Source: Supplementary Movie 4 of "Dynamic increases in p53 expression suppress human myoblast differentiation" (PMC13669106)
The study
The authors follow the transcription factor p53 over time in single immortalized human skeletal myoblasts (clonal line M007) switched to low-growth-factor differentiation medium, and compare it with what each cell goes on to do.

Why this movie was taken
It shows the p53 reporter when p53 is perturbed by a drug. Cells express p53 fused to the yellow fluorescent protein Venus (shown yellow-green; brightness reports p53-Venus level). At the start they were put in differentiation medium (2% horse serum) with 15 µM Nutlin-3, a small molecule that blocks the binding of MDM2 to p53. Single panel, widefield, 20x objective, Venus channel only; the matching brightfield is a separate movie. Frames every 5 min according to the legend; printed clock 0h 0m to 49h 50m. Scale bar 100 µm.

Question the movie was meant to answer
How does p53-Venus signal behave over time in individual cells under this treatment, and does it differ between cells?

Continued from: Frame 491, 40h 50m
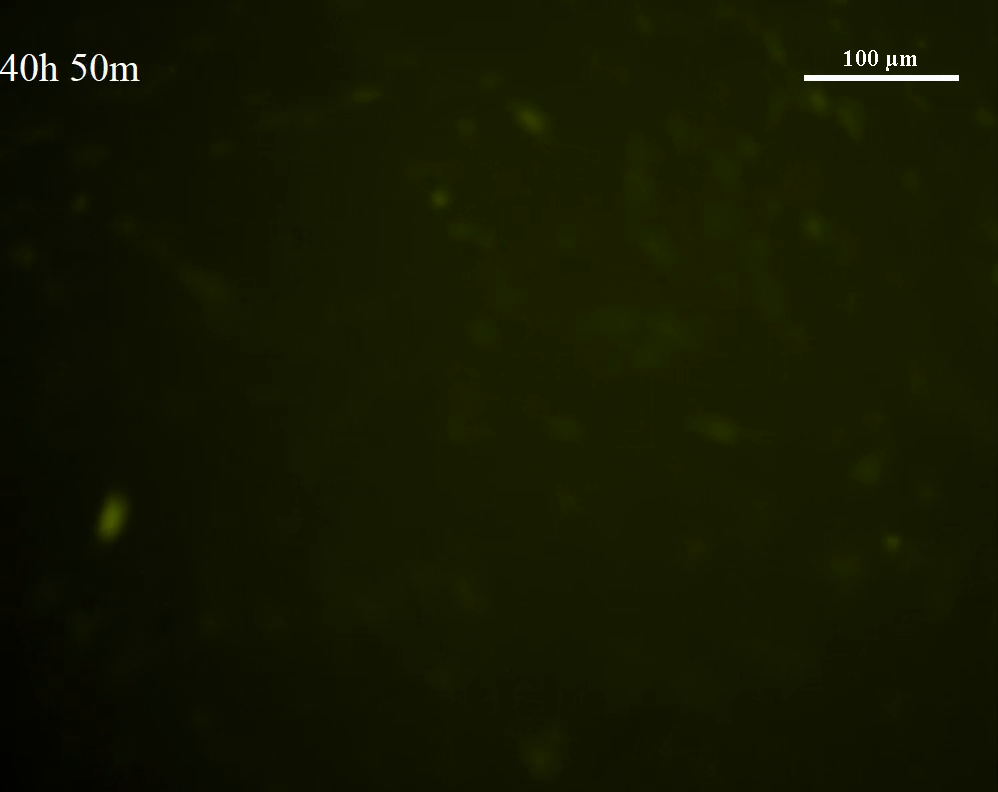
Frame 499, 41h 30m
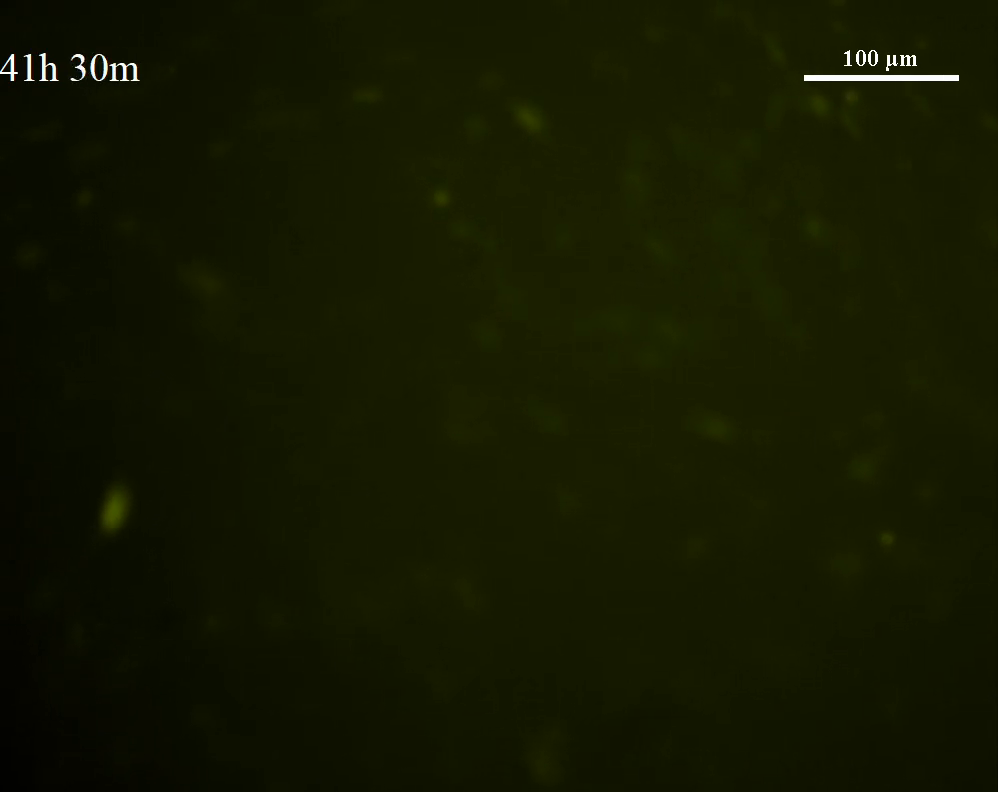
The myoblasts keep their p53-Venus levels nearly unchanged over these 40 minutes, as expected if synthesis and residual clearance are balanced in each cell. The elongated cell stays the brightest, varying no more than flicker while creeping only about 6 µm, so its high p53 continues without blocking small movements.

A faint, stretched cell farther along the same dim edge changes shape instead. Its streak, much longer than a nucleus, shortens into a more compact patch, mostly after 41h 10m. The cell is probably retracting a tail or moving its thin ends out of focus; concentrating existing signal this way requires no new p53, and some of that extended signal may be cytoplasmic autofluorescence.

The two small bright bodies remain compact, which makes ordinary mitotic rounding less likely for the second, condensed since 39h 45m. Another appears by 41h 5m near the upper edge and persists; it could be a shrinking cell or drifting fragment, so death cannot be scored here.

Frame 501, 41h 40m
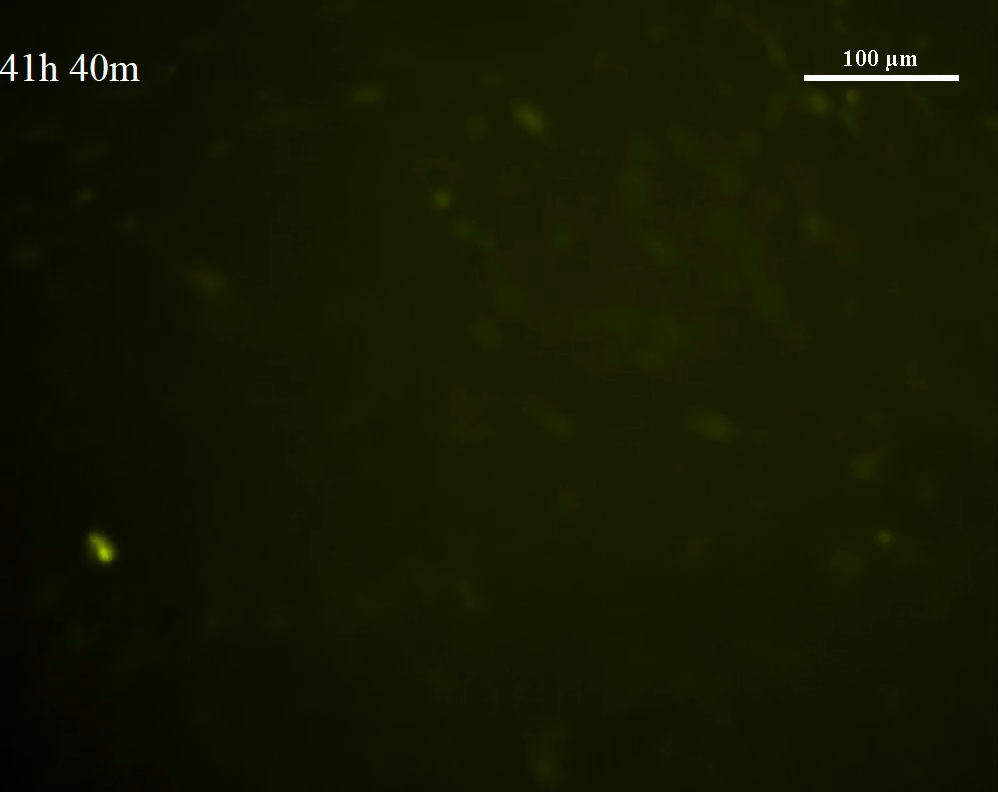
The elongated myoblast abruptly collapses, after about 25 hours of slowly rising p53-Venus and four hours at its plateau. Within five minutes its signal shrinks from an ellipse of roughly 30 µm to a compact spot about 15 µm across, displaced some 20 µm; by 41h 40m it is lobed, brightest at one end, and has moved little further. Its peak brightness more than doubles while its total signal rises only about 15%. Neighbouring cells and the haze stay unchanged, so this is local.

The nearly conserved total shows that contraction mostly packs existing fusion protein into a thicker body; new synthesis could hardly act so fast. The jump suggests that adhesions gave way and the cell recoiled or detached. Two other cells contracted in the same sudden way, at 19h 55m and 27h 40m, and later lost most of their signal at once, so apoptotic shrinkage is the leading guess here too. Lobing so soon after rounding is too quick for a normal human mitosis, and long-lived high p53 usually opposes division. Simple detachment remains possible, and the lobes are not proven fragments. If this cell was arrested, arrest did not protect it from collapse. Sustained p53 precedes the event, but these few cells cannot establish that it caused it.

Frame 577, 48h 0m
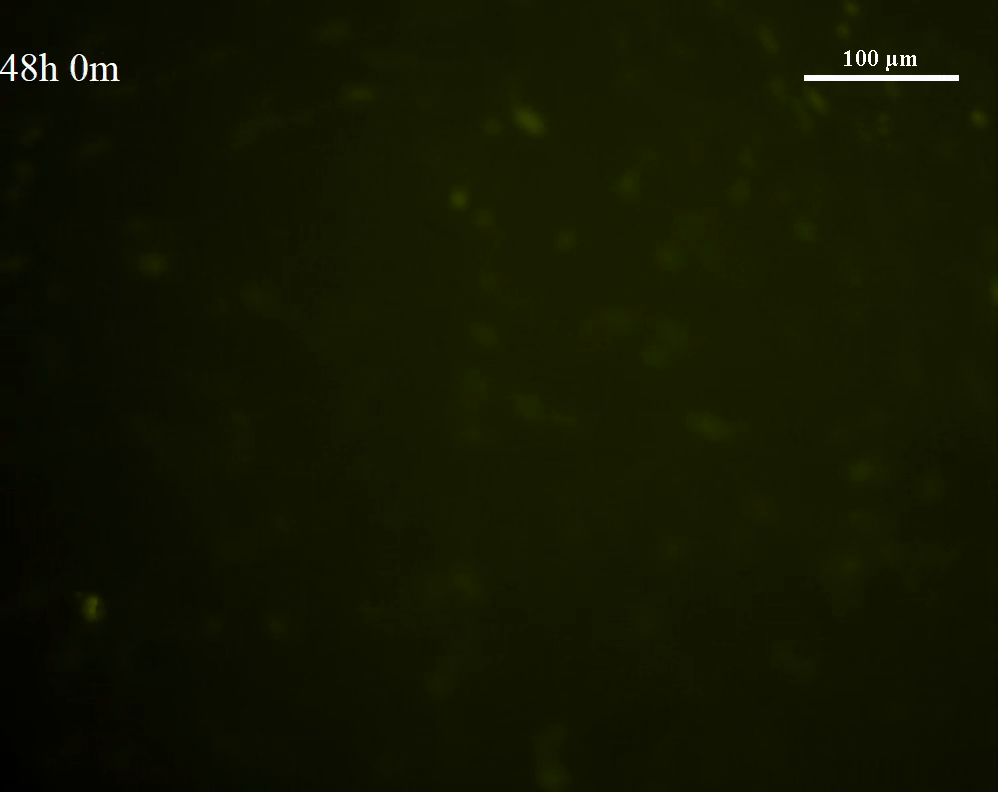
The collapsed myoblast is now probably a dying cell losing its p53-Venus. It stays compact, lobed and bright for about an hour and a half with its total signal unchanged, then loses about half of it between 43h 5m and 43h 15m, becoming a pale, round body about 17 µm wide with a small protrusion. A slower loss follows, to about a quarter by 46-48 hours. The remnant becomes irregular, drifts about 35-40 µm in all, and neither re-spreads nor yields visible daughters.

This sequence strengthens my guess of death. Steady signal followed by sudden release fits membrane failure after apoptosis; in cancer cells, soluble probe is released about 45 minutes to 3 hours after caspase activation (PMC5253725). Proteolysis or defocus could contribute, and the residue may be trapped protein or autofluorescence.

It is not alone. The small body near the upper edge loses most of its signal between 45h 20m and 45h 30m, and the one that appeared at 37 hours fades over several hours from about 42. Another cell contracts abruptly at 41h 55m. Recruitment has levelled off, with about 70 cells still visible. The formerly stretched cell stays compact and migrates some 35 µm, so its shortening was not the start of death.

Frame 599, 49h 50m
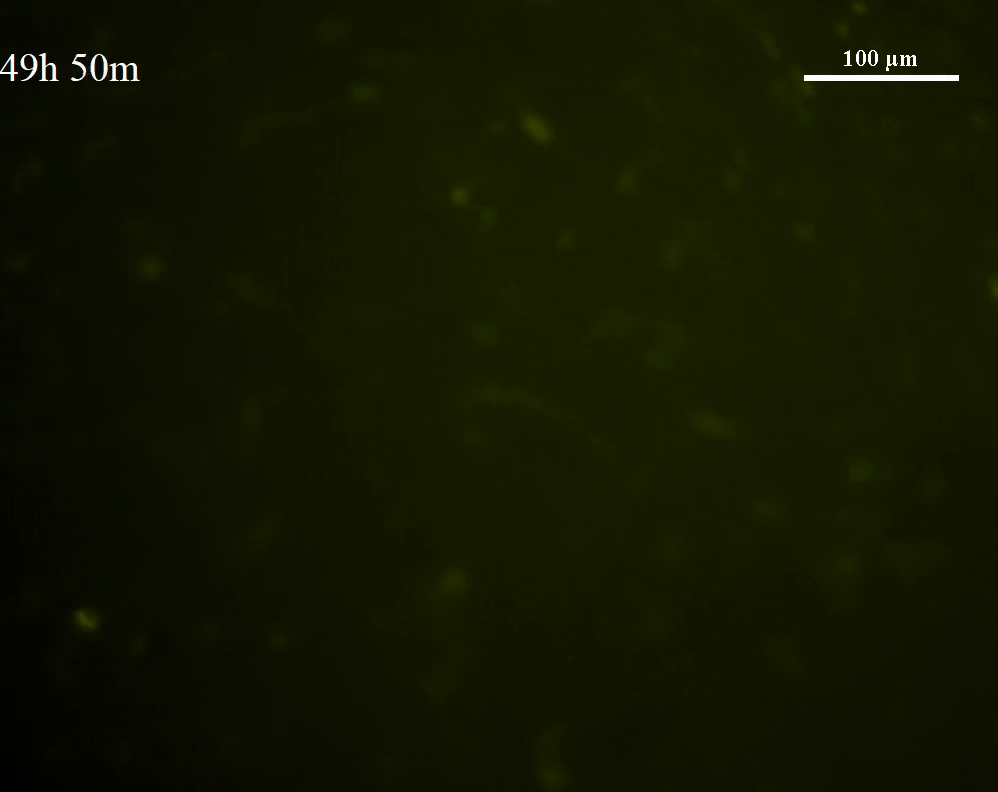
The surviving myoblasts end the movie still differing in p53-Venus, with about 70 visible, no new recruitment and no shared pulse in these last 110 minutes. One faint central cell stretches from about 40 to nearly 80 µm, forming a long, curved streak by 49h 30m. It is probably extending its body to migrate or taking on a more spindle-like shape; elongation alone does not show differentiation. A cell below it contracts within five minutes at 48h 5m and stays compact and distinct. One small, steady body near the edge loses about two thirds of its signal between 48h 50m and 49h 0m, the same sudden loss seen in earlier compact bodies, so membrane failure is likelier than fading p53.

The collapsed cell's remnant shifts about 10 µm and changes orientation without re-spreading, like a loosely attached corpse carrying trapped or autofluorescent material.

Overall, p53-Venus rises late and unevenly but in more and more cells until about 40 hours. The drug-free companion culture ends with only about five such cells, which supports a Nutlin-3 effect, though one field per condition cannot prove it. Several probable deaths occur in p53-positive cells, but this channel cannot show that p53 level decided them.

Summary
These myoblasts set their p53-Venus level by balancing synthesis against destruction. MDM2 normally keeps p53 short-lived, and Nutlin-3 should lengthen its life by blocking their binding. No rise could be told from background through 2h 50m. A central pair of cells emerged at about 4-5 hours, and recruitment then continued for a day and a half: about 16 visible cells at 9h 10m, 30 at 15h 30m, 50 at 28h 10m and 70-75 from 40h 50m on. Such slow, staggered onset suggests that reporter synthesis or cell state, not just drug entry, limits accumulation.

Single cells followed different courses. The brightest elongated cell emerged at 12-13 hours, gained signal until about 37 hours and held it to 41h 30m. An edge cell rose until about 24 hours and stayed near that level to the end. The central pair declined modestly. Some cells kept migrating with p53-Venus visible. Others contracted into compact bodies, and at least six compact bodies lost most of their signal within about 5-15 minutes, so they were probably dying. Arrest and differentiation cannot be read in this channel.

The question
The movie answers this largely. p53-Venus rises late, persists in most cells that can be followed, and differs between cells in onset and level. The 2h 50m frame shows little above the haze, whereas 41h 30m shows one strongly bright cell among many fainter ones. No synchronized or repeated pulses appear. Weak pulses could be hidden by haze, focus drift and uneven illumination, and contraction brightens cells without new p53. In other p53-Venus lines, low Nutlin-3a doses give pulses, and in three of five lines 10-50 µM gave one pulse and then a steep rise (PMC9004066); an early pulse is not resolved here.

The drug-free companion culture begins with a similar number of faint patches, about a dozen, but afterwards never shows more than about ten. This supports Nutlin-3 as the cause of the accumulation, with the limit of one field per condition. Neither movie links p53 level to fate, and the brightfield movie supplied for this treatment shows a different field, so these cells cannot be scored in it.

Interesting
First, cells collapse within five to ten minutes (19h 55m, 27h 40m, 41h 35m) and then lose most of their signal about 6, 3.5 and 1.5 hours later. In the two brighter cells the collapse nearly conserves total signal. This fits apoptotic shrinkage followed by membrane failure. I am fairly confident of death, but not of its type or of p53 as its cause; in mouse primary myoblasts, Nutlin-3 did not increase apoptosis (PMC5918193). A caspase-3/7 reporter and a membrane-impermeant dye in the same field would test the type; p53 knockdown or caspase inhibition would test the cause.

Second, detectable onset is staggered over more than 30 hours despite a shared drug. Cell-cycle stage, reporter expression or MDM2 level could set it. The spread is clear; its cause is a guess. A constant nuclear marker, a cell-cycle reporter and endogenous p53 staining at several times would help.

Third, some faint streaks far exceed nuclear length, reaching nearly 80 µm by 49h 30m. They could be cytoplasmic p53-Venus, but autofluorescence is at least as likely. Imaging reporter-free cells, with a nuclear dye and confocal sections of both lines, would separate these.

